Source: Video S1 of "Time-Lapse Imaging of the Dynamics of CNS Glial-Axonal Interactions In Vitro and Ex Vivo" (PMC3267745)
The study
The authors film glial cells and axons of the mouse central nervous system, in spinal cord cultures and in explanted spinal cord, to study how oligodendrocytes ensheath axons.

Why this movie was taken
It follows live cells after static images of fixed cultures. Cultures were made from embryonic spinal cord of shiverer mice (Mbp mutant, no compact CNS myelin). Neurospheres from beta-actin-GFP mice, with GFP in the cytoplasm, were added on day 13 in vitro and filmed from day 17. Only added cells and their descendants carry GFP, shown here as white on black; the host neurites have no label of their own. The authors call the filmed cells oligodendrocyte progenitor (OPC)-like, from their shape only. Single panel, widefield fluorescence, Nikon TE2000, 40x objective. Stated timing is one image every 4 min for 24 h, but the file has 149 frames, fewer than that implies, so its exact span is uncertain. No clock or scale bar is visible in the first and last frames.

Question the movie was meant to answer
How do the cell bodies and processes of the GFP-labelled cells behave over time in relation to neurites?

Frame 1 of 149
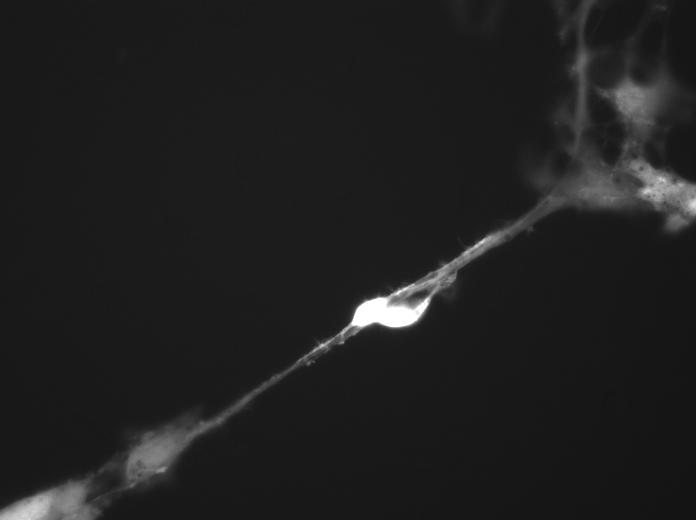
The system is a young oligodendrocyte lineage growing among spinal cord axons. In the CNS, progenitors migrate along neurites and sample them with motile, actin-rich processes; some then differentiate and wrap axons, using MBP to compact the myelin. The host neurons here come from shiverer mice, which lack functional MBP, while the GFP-labelled cells derive from added neurospheres. The movie asks how these cells move their bodies and processes relative to neurites, not whether compact myelin forms.

At the start, OPC-like cell bodies sit midway along a taut tract linking two clusters of GFP-labelled cells. The cell mass has two lobes, so it may be two cells in contact, perhaps recently divided sisters, or one irregular soma; GFP saturation hides any boundary. Long processes run from it both ways along a single axis, which suggests they follow a neurite bundle, although the neurites are unlabelled and the line could be partly GFP-positive processes alone. One lobe sends out a separate arm that bows away and meets the tract again at a small, frilled, sheet-like ending, probably an exploratory tip. Fine spikes along the tract look like filopodia. The cells are therefore attached, polarized and extended; whether they are migrating or settled cannot be judged from one frame.

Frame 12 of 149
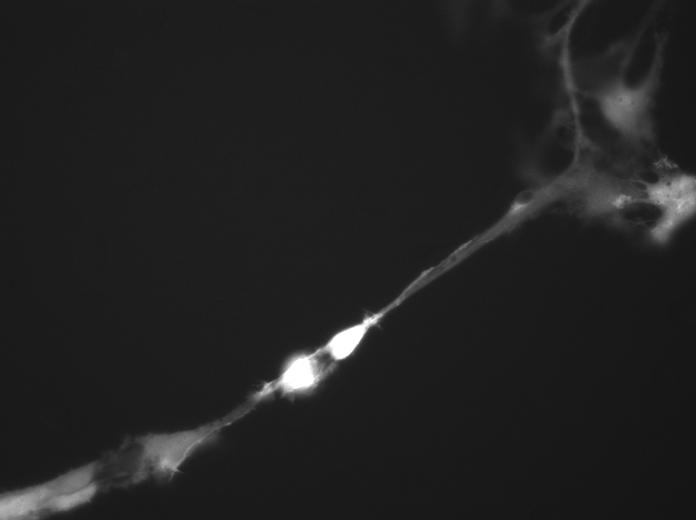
The OPC-like cells are two separate, motile cells that travel together along the tract toward the lower cluster, settling the earlier doubt about one soma or two. A clear seam first divides them, so their later separation is not a division. The bowed arm is drawn in early, and the trailing cell extends a thin process forward past its neighbour. The somata then overlap into one mass before one advances rapidly by more than a body length while the other lags, still linked to it by fine strands.

The forward process suggests that the trailing cell overtook its neighbour, but GFP saturation hides their identities during overlap. The stop-and-go advance fits soma translocation, in which a process anchors ahead and actomyosin contraction, probably with microtubule motors, pulls the nucleus forward. The tract persists behind them, so it is not made only of their processes; it probably contains neurites with other GFP-positive processes along them.

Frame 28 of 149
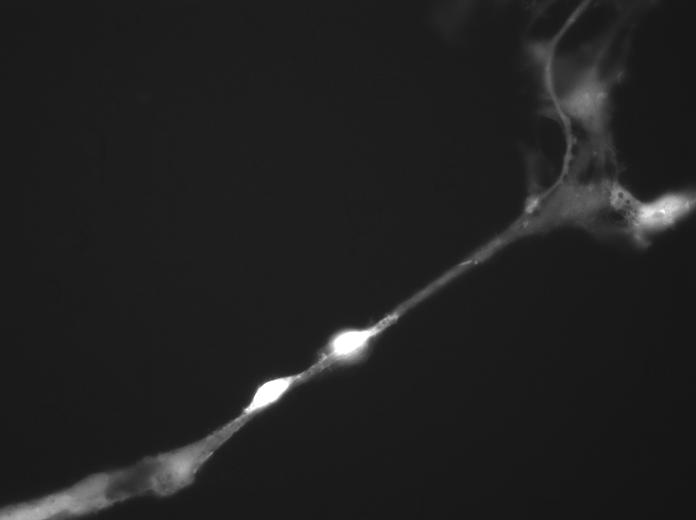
The two OPC-like cells reverse direction and apparently pass each other, so their earlier joint run toward the lower cluster was not a lasting directional choice. The rounder cell first advances nearly to that cluster, trailing a thin looped arm back toward the tract. It then turns back and meets the spindle-shaped cell coming the other way. Their somata merge into one outline, reappear as two offset lobes, and separate with the spindle now nearer the lower cluster and the rounder cell beyond it. The matching shapes favour an exchange over a rebound, although saturation hides the crossing and the cells could have swapped shapes.

The rounder cell's blurred halo suggests that it sits off the focal plane, probably riding around its neighbour on the bundle's surface. Processes extend both ways along the tract throughout, so reversal probably needs only a switch in which process adheres and pulls. Contact did not visibly halt either cell, unlike the contact repulsion described for OPCs in vivo.

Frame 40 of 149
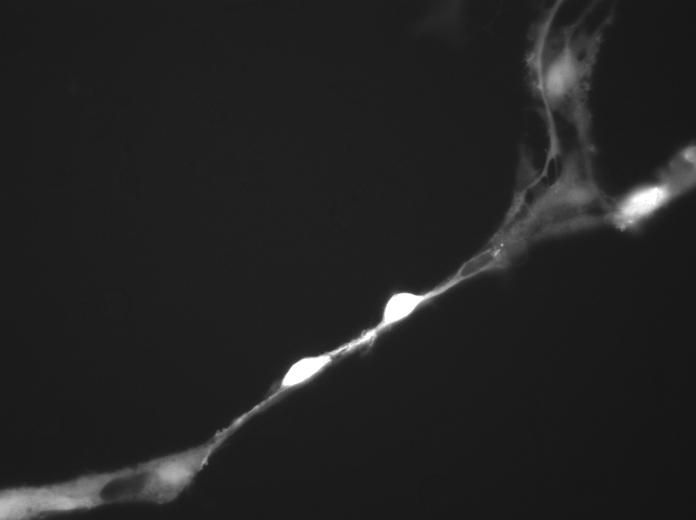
The two OPC-like cells now work their way toward the upper cluster at different times, with a process leading and the soma following. The rounder cell's leading process advances along the tract from a frilled tip close to the soma until it reaches the edge of the upper cluster, where it appears to fork around a small gap. Its soma follows in small steps, with one brief slip back, for a net gain of about a body length or more. The spindle cell stays almost still, then reverses and follows late, leaving a thin process anchored to the lower cluster.

This lag supports soma translocation, probably with tip adhesion preceding contraction. Both somata now bulge from one side of the tract, which strengthens the idea that they ride on its surface. Filopodia and a branched, fan-tipped side process appear and soon disappear or fold back into the tract, so the cells are still exploring rather than visibly ensheathing; the unlabelled neurites leave their exact contacts unknown.

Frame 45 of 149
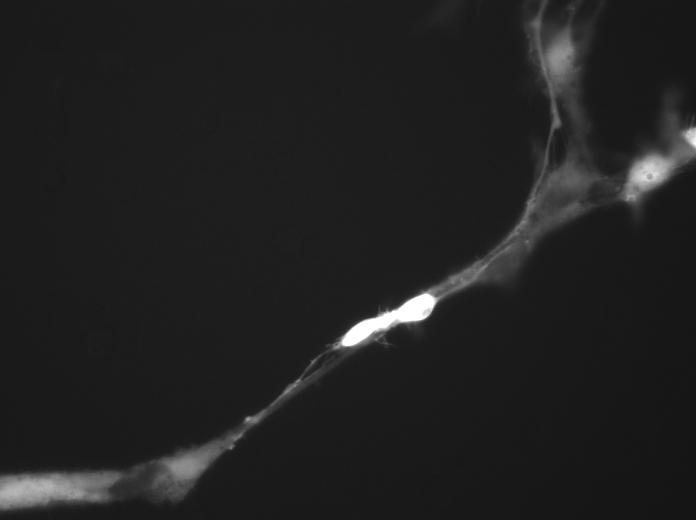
The spindle cell now closes the gap to the rounder cell, moving up the tract steadily at first and faster near the end, when a thick arm from its front spans the gap. The rounder cell gains much less ground, about as much as the upper cluster itself shifts, and slips back slightly once they meet, so this is mainly the spindle cell catching up. Short spikes, probably filopodia, bristle around the junction, but saturation hides whether the cells actually adhere.

The rounder cell's leading process draws back from the upper cluster to a frilled stub near the soma and then is lost from view, which probably removes its forward anchor and explains its stalling. The outline of the gap stays faintly visible as the process shortens, so the earlier "fork" probably belonged at least partly to the upper cluster. Behind the spindle cell, bright tips withdraw from the lower cluster and thin strands bow off the tract, consistent with rear adhesions releasing. Reaching a cluster therefore did not stabilize the process, which still favours exploration over ensheathment.

Beyond the upper cluster, a clump sharpens into a soma with dark, vacuole-like spots, and another brightly labelled cell comes into view, reaches the clump and draws back within a few frames, so more motile cells share this bundle.

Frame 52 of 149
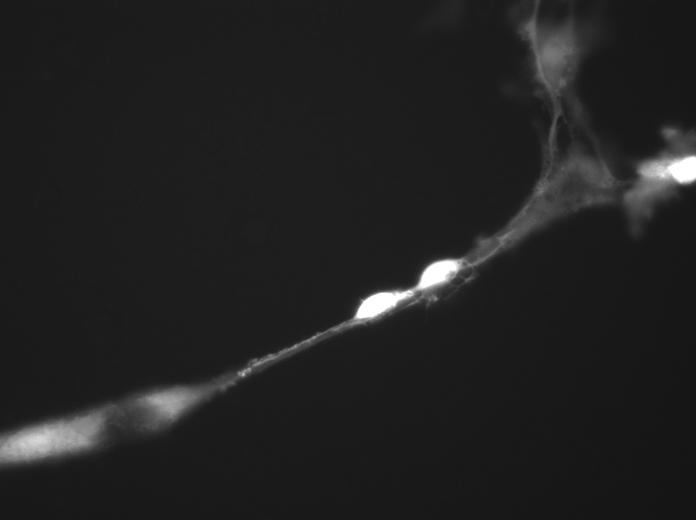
The two OPC-like cells stay pressed together for most of this interval and then part abruptly, so their contact is tolerated but not lasting. The overlapping somata separate late as the spindle cell slips back and the rounder cell edges toward the upper cluster. Spiky strands still bridge the gap, and the visible seam and history argue against a division. The rounder cell puts out short-lived spikes and then branched strands ahead of and beneath its soma, probably rebuilding the forward grip it lost; its net gain is only about half a body length.

Behind the spindle cell, the looped strands fold back onto the tract, but bright knobs persist beside the lower cluster, so the rear release I suggested was at most partial. The lower cluster then swings sharply into line with the tract while the upper cluster hardly moves, carrying both cells sideways. This suggests a flexible cable under tension, so some apparent displacement is not migration. Beyond the upper cluster, the brightly labelled third cell returns to view, perches on the neighbouring soma, leaves and comes back alongside it, so it is also moving to and fro.

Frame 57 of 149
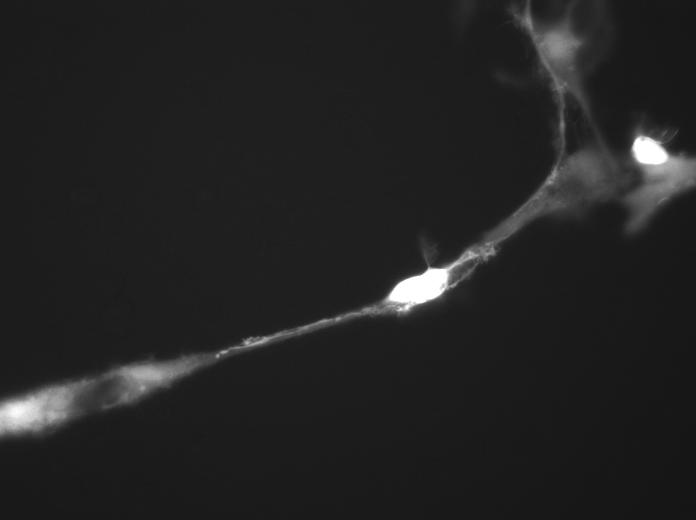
The two OPC-like cells come back together, so their parting was brief. The rounder cell first slips back about half a body length from the upper cluster, then the spindle cell moves up until their somata share one outline. Saturation again hides the boundary, and the history points to overlap rather than fusion.

The rounder cell's looped strands meanwhile reach farther toward the upper cluster even as its soma retreats, so process extension is uncoupled from soma movement; the new grip probably cannot yet bear traction. A feathery side process from the upper soma probes away from the tract, and the knobs persist beside the lower cluster, so the rear attachment probably holds.

The bright cell beyond the upper cluster advances about a body length toward it, then becomes more compact, with fine spikes. Its neighbouring clump does not move with it, which supports active migration. The lower cluster keeps swinging, again shifting the tract.

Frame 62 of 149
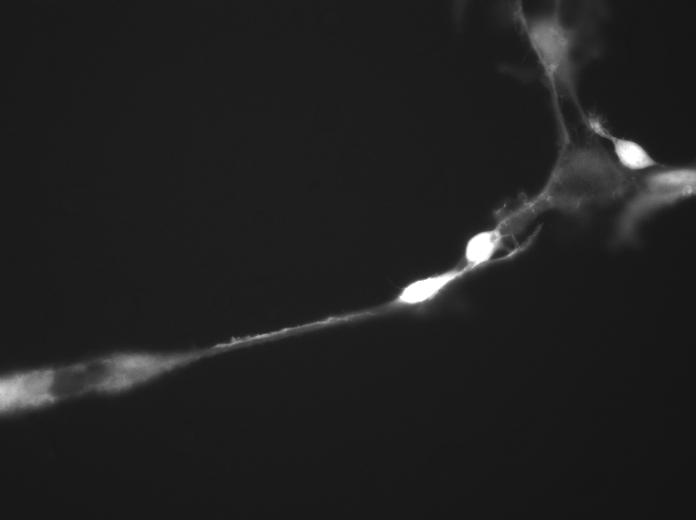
The rounder cell breaks out of the overlap and leads toward the upper cluster. The joint mass first lengthens, then a waist appears and the two somata separate late, again without signs of a division. The rounder cell gains more than a body length, while the spindle cell creeps forward only slightly.

Before this advance, the feathery side process disappears and the looped strands pull in and re-form as a frilly mesh. That mesh then opens into fringes along the tract and a separate arm held off it by fine cross-strands. The new grip may now bear traction. However, the arm appears continuous with the spindle cell's front process beneath its neighbour, so some strands I assigned to the rounder cell may be the spindle cell's.

The third cell changes from compact to bipolar: its leading process extends, shortens, then re-extends to a frilled tip beside a strand of the upper cluster. Its soma shifts back and forth with little net gain, so it is probably polarizing before moving on.

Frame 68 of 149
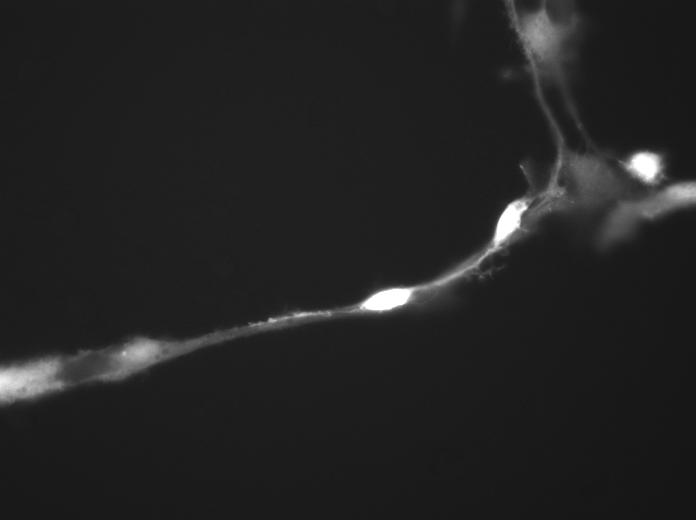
The two OPC-like cells now move apart in opposite directions, so the pair disperses rather than travelling on together. The rounder cell moves about a body length toward the upper cluster, while the spindle cell slips back by a similar distance toward the lower one. The rounder cell makes most of its advance early, as its front strands shorten along the tract; a frilled tip then holds the upper cluster's edge while the soma slows, lengthens and edges closer. This fits a grip that now bears traction, although tip and soma advance largely together. A side spike keeps probing off the tract.

The arm beneath the rounder cell curls into a loop, then reappears as a process running from the spindle cell to a branched tip, which ends up behind the rounder soma. This strengthens the idea that the arm belonged to the spindle cell, which probably lost its forward hold.

The third cell loses its frilled leading process, backs away slightly and rounds up with short spikes, so its polarization was not sustained. Meanwhile the tract bows from nearly straight to curved, probably as tension shifts, adding to the apparent displacement.

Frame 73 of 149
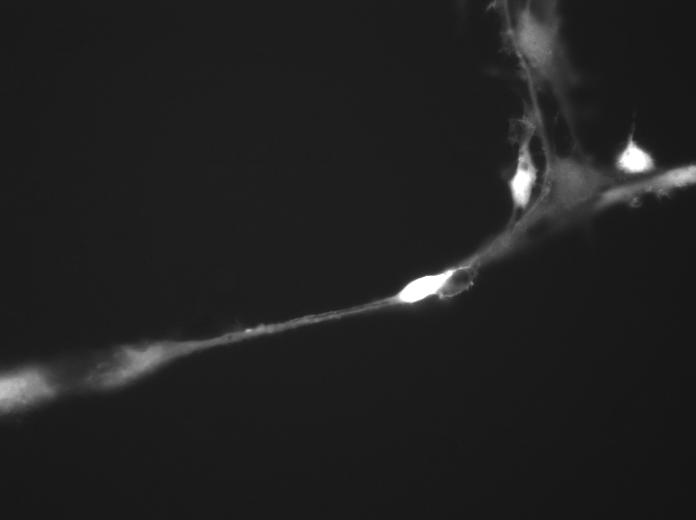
The rounder OPC-like cell turns at the upper cluster and starts along a strand leaving it, so the cluster works as a junction where the cell changes route rather than as an endpoint. Its leading process first fans and hooks beside that strand, then lengthens along it. The soma follows steadily for most of a body length, stretching into line while a thin rear process still holds the tract. A gap opens between soma and strand, so the cell is probably suspended between front and rear grips. Dark spots in the thick process may be vacuoles.

The spindle cell's branched front extends and retracts while its soma barely moves. The process then shortens, and the soma jumps forward nearly a body length, which fits tip-first traction. Its front ends in a thin-rimmed loop, which may be a folded process or encircle something unlabelled; it is not evidence of ensheathment. This renewed advance means my "dispersal" was premature.

The third cell moves away from the cluster, then returns and re-forms a single spike, so it remains unpolarized.

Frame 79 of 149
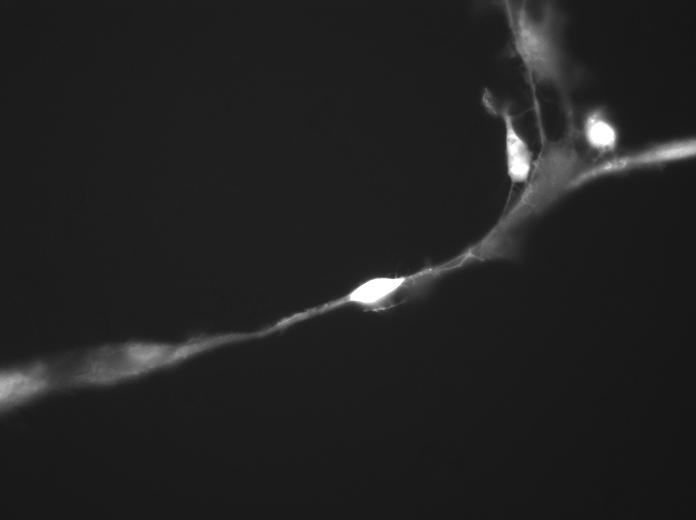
The spindle cell reverses again, so its jump toward the upper cluster was not a commitment. Its soma first creeps forward, then slides steadily back toward the lower cluster by more than a body length. Its front ends in a branched tip that stays at nearly the same place on the tract, so the process stretches as the soma withdraws; the front grip probably persists while rear traction dominates. Spiky tips also appear at the upper cluster's base, but they lie beside the rounder cell's rear threads and could belong to either cell. The rimmed loop opens into a spiky fringe and then an arm beneath the soma, favouring a transient membrane fold over ensheathment.

The rounder cell stalls beside the cluster strand. Its leading process veers away from that strand into a hooked, frilled tip, though fine bridges still reach the strand and thin rear threads hold the tract. Its slight late shift mostly matches the cluster's own movement.

The third cell extends a knob-tipped process and touches down on the strand below it, then rounds up and shifts toward the cluster, partly carried with the tissue. The lower tract becomes wavy, probably as tension relaxes.

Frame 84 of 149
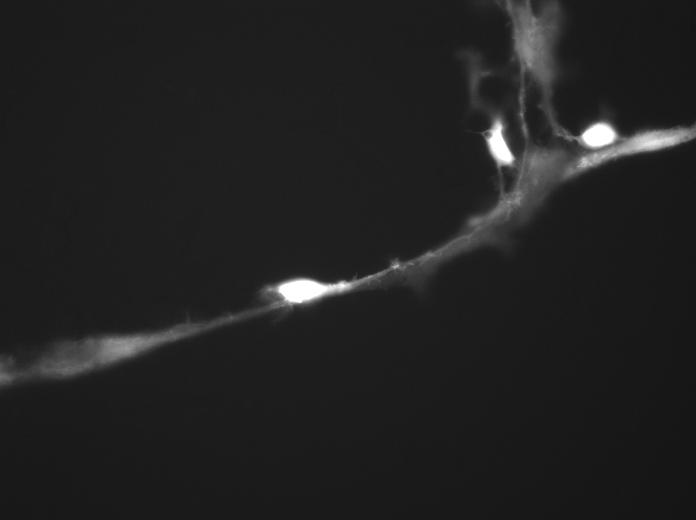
The spindle cell continues its run toward the lower cluster, gaining more than a body length before it stalls. A knobbed tip appears on the tract ahead of it, the front thickens, and the soma then slides forward, fitting tip-first traction again. Late on, the front splits into two prongs around a small loop and becomes blunt, so its forward grip is probably weakening. Behind the soma, spiky branches form and fold at nearly the same place on the tract while the rear process stretches, suggesting that a rear contact persists.

The rounder cell remains suspended by rear threads. The spiky patch at the upper cluster's base persists and spreads into a fine mesh where these threads land, so it is probably this cell's own rear grip. Its hooked process lengthens and branches but blurs, probably reaching out of the focal plane, while a fine new spike forms at its base. Its small shift again mostly follows the cluster.

The third cell extends a process away from the strand below, withdraws it within a few frames, and ends oval. A fine link now joins it to a cluster strand; which side made it is unclear.

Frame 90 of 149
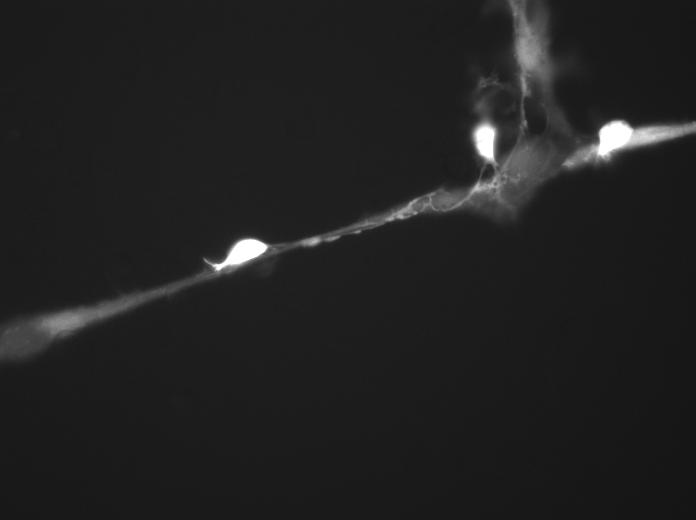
The spindle cell keeps drifting toward the lower cluster while the rounder cell appears to shift its effort backward onto the tract. The spindle soma first edges back, then slides toward the lower cluster and moves farthest in the last step, but the cluster and tract shift the same way, so only part of this displacement is active migration. Its front remakes itself repeatedly: a thin prong, a knobbed branch, a looped veil, then a hooked, forked foot on the tract with the soma arched behind, probably a renewed grip.

Behind it, a kinked thread becomes a looped mesh that joins the rounder cell's rear threads. Some "rear contacts" I assigned to the spindle cell may therefore be the rounder cell's, or both cells' processes overlapping. The rounder cell's hooked process shrinks to a faint curl while branches spread at its rear base, perhaps preparing a reversal.

The third cell loses its fine link, probes in changing directions, and settles onto the strand below through a short, spiky foot.

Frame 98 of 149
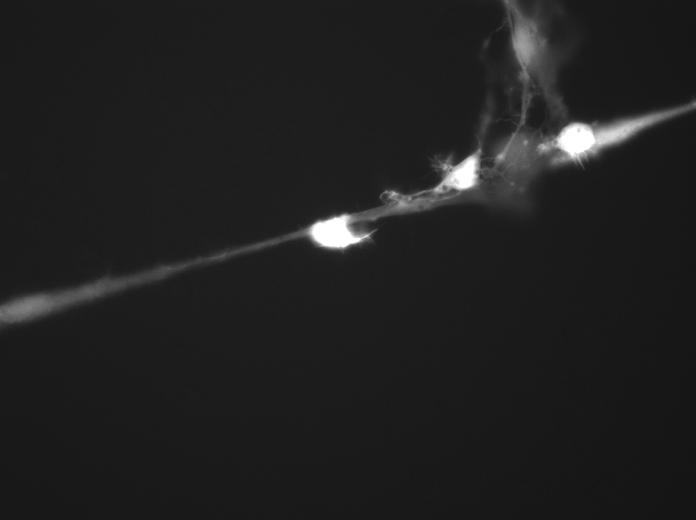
The two OPC-like cells now converge, each reversing its recent course. The hooked foot I read as the spindle cell's renewed grip toward the lower cluster did not hold: it disappears, the soma rounds up briefly, then polarizes the other way and advances well over a body length toward the upper cluster. The lower tract shifts in the opposite direction, so this is active migration rather than drift. A thin veil ahead of the soma closes into a loop and reopens as two spiky prongs, again a transient fold rather than lasting ensheathment.

The rounder cell's rear branches did prepare a reversal. They become a holey mesh on the tract, then its soma turns triangular and descends onto the bundle, with a curled tip ahead and a faint process left toward the cluster strand. The bright strands between the cells become less distinct, probably as processes retract or remodel.

The third cell lifts off its strand, moves about a body length toward the cluster early on, then settles as a round, short-spiked cell.

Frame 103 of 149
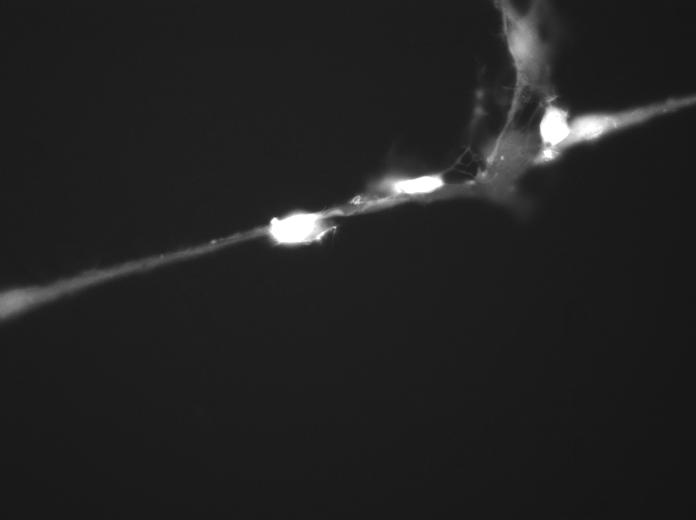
The rounder OPC-like cell commits to the tract, while the spindle cell reverses again, so both now head toward the lower cluster and the convergence I described stalls short of soma contact. The rounder cell's curled tip first unfurls into a holey strand along the bundle. Its soma then flattens and lengthens onto the tract, gaining about a body length with the largest step last, while a fine mesh still spans the gap to the upper cluster. This again fits front adhesion, then pulling, with slow release of rear contacts.

The spindle cell rounds up, puts out thin processes both ways, then slips back about half a body length, only partly with the drifting tissue. Its forward prong survives but projects off the tract, so it probably lacks traction. The retreat follows the rounder cell's strand nearing it; contact repulsion is possible, though earlier contacts were tolerated.

The third cell edges to the upper cluster, alternating compact and elongated shapes, and ends spanning toward a cluster strand with a bright foot below, probably gripping both sides.

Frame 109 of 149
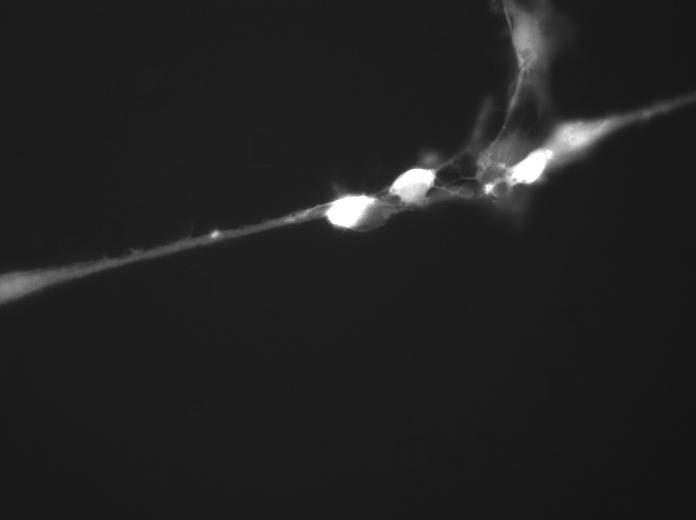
The spindle cell reverses once more and closes on the rounder cell, while the third cell begins crossing the upper cluster toward the tract. The spindle soma gains about a body length, with one brief slip back. A dim, thin-rimmed sheet opens on its forward side as the soma advances, probably a lamella spread along the bundle, though a bleb or fold is possible. A bright knob stays on the tract behind, perhaps a rear contact. This approach weakens the contact-repulsion idea.

The rounder cell makes almost no net progress, so its "commitment" toward the lower cluster was premature. It changes from flattened to tilted to broadly oval while mesh strands still tether it to the cluster, probably balancing opposing pulls.

The third cell loses its spike toward the cluster strand and rounds up, then elongates as its foot spreads into a spiky fan at the cluster's base. Its soma slides about a body length toward that foot, more than the tissue shifts, which supports active tip-first traction.

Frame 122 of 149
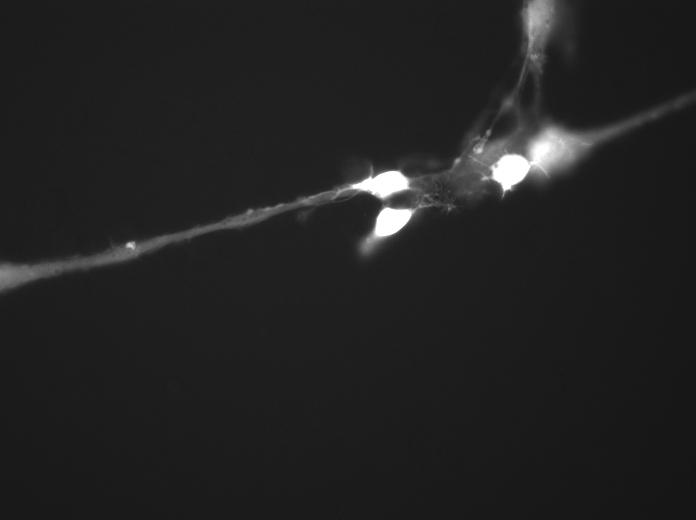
The spindle cell slides beneath the rounder cell and drops off the bundle level with it, so the approach ends in overlap instead of repulsion. The spindle soma first hesitates, extending and retracting a thin process toward the upper cluster. It then slides forward below a stretched forward arm, fitting tip-first traction. The somata join around small gaps, then separate without clear signs of division; saturation leaves their identities probable, not certain. The presumed spindle cell now hangs off the bundle, tethered toward the upper cluster, with a blurred process reaching away; it has drawn abreast of its neighbour but not yet moved past it. The rounder cell flattens along the tract and regrows a pointed, spiky front toward the lower cluster, but its small shift roughly matches the tissue drift.

The third cell's crossing stalls: it twice shares an outline briefly with the soma on the outgoing strand, its foot repeatedly extends and withdraws, and it ends round and spiky beside the cluster. The knob behind the spindle cell travels nearly two body lengths toward the lower cluster, beyond the drift, so my rear-contact reading was probably wrong; it may be a moving process tip or cell fragment.

